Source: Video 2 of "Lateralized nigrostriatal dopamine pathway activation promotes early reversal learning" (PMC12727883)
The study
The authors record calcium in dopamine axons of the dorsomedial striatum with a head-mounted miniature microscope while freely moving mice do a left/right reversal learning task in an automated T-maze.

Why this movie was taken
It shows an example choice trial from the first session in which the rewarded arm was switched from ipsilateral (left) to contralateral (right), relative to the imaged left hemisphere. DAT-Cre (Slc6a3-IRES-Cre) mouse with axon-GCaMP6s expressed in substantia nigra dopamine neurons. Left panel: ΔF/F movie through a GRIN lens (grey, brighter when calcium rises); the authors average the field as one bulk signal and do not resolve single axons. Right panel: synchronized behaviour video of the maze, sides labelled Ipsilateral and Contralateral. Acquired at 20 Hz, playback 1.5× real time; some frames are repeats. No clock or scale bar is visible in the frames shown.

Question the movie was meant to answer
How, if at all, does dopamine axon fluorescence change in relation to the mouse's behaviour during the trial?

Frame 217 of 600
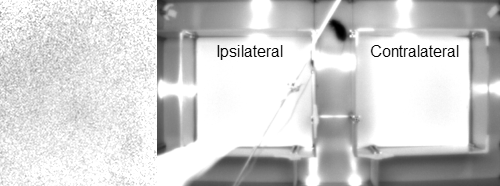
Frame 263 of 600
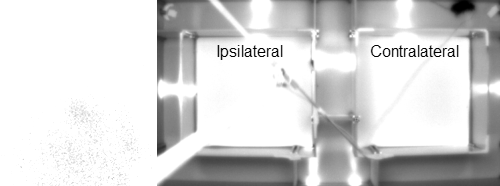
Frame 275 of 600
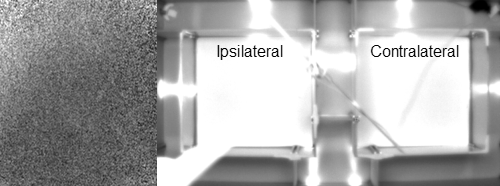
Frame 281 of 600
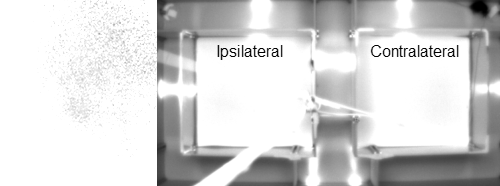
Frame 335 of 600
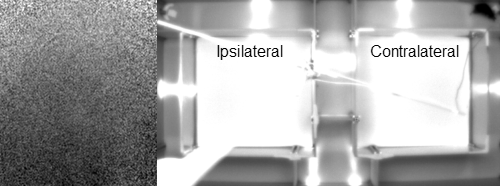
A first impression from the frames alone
Two saturating dopamine axon activations, split by a dip that starts before arrival. Seen: the field saturates as the mouse swings right and runs the arm. It falls below its starting level in the lower field by 275, as the mouse reaches the corner, then resaturates by about 281-291 with the body in place. Established: dorsomedial dopamine axons can respond to contralateral choice or movement and, in some studies, to reward feedback. Inference: an approach or choice component may end before a separate arrival or outcome component. If so, one trial-averaged peak would merge two signals, and a ramp that simply grows until reward would not fit the dip. In the companion incorrect trial, no saturating plateau followed arrival. Sensor clipping, slowing at the corner and unseen licking keep the causes open.

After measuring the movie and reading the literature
Dopamine signal dips as mouse reaches reward corner
In the one correct trial available, the dopamine-fibre signal fell for about half a second as the mouse slowed into the reward corner and then shot back up, but the same pause also occurred once where no reward arm had been reached, so it does not by itself show separate choice and reward signals.

The deciding tests cannot be run here: there are no unclipped traces, no reward or lick times, no second correct trial and no omission in the same arm. What can be shown is timing in one trial.

The pixels support the first reader's description, with corrections. As the mouse swings into the contralateral arm the dopamine-axon field saturates for about 2 s (frames 224-264), falls across the whole field to 110 of 255 at frame 276, and saturates again from 281 for 1.3 s. The fall accompanies the last slow advance, the trough comes as the mouse stops at 273, and the rise follows with the body stationary. A third, short plateau comes at 320-325. The dip is 'below starting level' only against the first few frames; elsewhere the field goes fully black, so this is a partial fall.

An image artefact is unlikely. The noise pattern does not shift in the dip although added shifts are recovered, and cable motion does not generally track fluorescence change. One cable swing does coincide with the re-rise, and axial defocus is not excluded.

The interpretation cannot be decided. In its favour, 1 of 1 rewarded arrival resaturates and 0 of 1 unrewarded arrival does. But those two differ in side as well as outcome. Of three deep dips with return to saturation in the two movies, only one is at a reward corner; another is at a stop in the start area, the third at the choice turn of the incorrect trial. An ordinary movement-offset rebound is not sufficient either: only 2 of 6 detected stops show it, and 0 of 4 in Video 1. A mixture of stopping and reward contact remains the best account, at about even odds, and its cause is inferred.

The source paper makes the result largely ordinary. Figure 1E plots dopamine-axon signal falling through motion offset and rebounding without reward. Choice and reward epochs are analysed separately and both carry contralateral activation early in reversal. Figure 4B shows a fall after completion, then a shoulder higher when rewarded. Its example correct trial in Figure 2D shows no second large peak after completion, and could not be matched to the movie. Other papers already separate choice, movement and reward components in these axons. What is left is the depth of one dip in one trial.

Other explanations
1. Separate approach/choice and arrival/reward components, the second rise being mainly reward-evoked: about 30%. For: 1 of 1 rewarded arrival resaturates, 0 of 1 unrewarded arrival does; Figure 4B. Against: arm side and outcome are confounded, reward contact unseen, n = 1 each, and the same shape occurs at stop 75 and at the Video 1 choice turn.
2. Ongoing fluctuation that happened to fall here: about 17%. For: 3 dips to about 150 or lower with return to saturation within 1 s occur in the two movies (main 66 and 276, Video 1 145), and only 1 of 3 is at a reward corner. Against: timing close to the stop, but n = 1.
3. Motion, focus or cable artefact: about 3%. For: cable swing at about 279. Against: zero shift with positive control, stable noise map, no general cable correlation. Axial defocus was not excluded.
4. Clipping creating a false dip: rejected, because the fall to 110 is unclipped. Clipping does hide peak sizes and any dips inside the plateaus.

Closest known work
PMC12727883 (source, opened) is nearest: separate choice and reward-delivery activation in the same axons and task, and the motion-offset dip/rebound. Left as new: only that in one trial the fall between them is deep and the second rise resaturates, not a new kind of signal.
PMC6464606 (opened, passages): DMS-projecting dopamine terminals in a reversal task with separate kernels for successive events; contralateral signal distinct from RPE, and side selectivity reverses just after the lever press as movement direction reverses. Differs: photometry, lever task.
PMC8387116 (opened, passages): DMS dopamine axons respond to contralateral stimuli and to contralateral actions only when rewarded. Differs: visual task.
PMC7771962 (opened, passages): DMS axons carry contralateral orienting, value and reward feedback in different trial phases, explained by a moment-by-moment TD error. Differs: imposed delays, not a self-paced maze.
PMC10931818 and PMC11474027: search openings only, not opened.

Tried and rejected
- Repeated or spliced frames: none outside clipped stretches.
- Lateral image shift: none, with positive control (first version of the script failed).
- Cable movement as driver: no lagged correlation with fluorescence change, one coincident swing.
- Running speed as sole driver: zero-lag r 0.45 here but 0.10 in Video 1.
- Stopping as sufficient cause: only 2 of 6 stops.
- Matching to Figure 2D: no better than reversed or rolled controls.
- Spatial wave: a bottom-first fall is visible, but clipping and amplitude gradients prevent the claim.

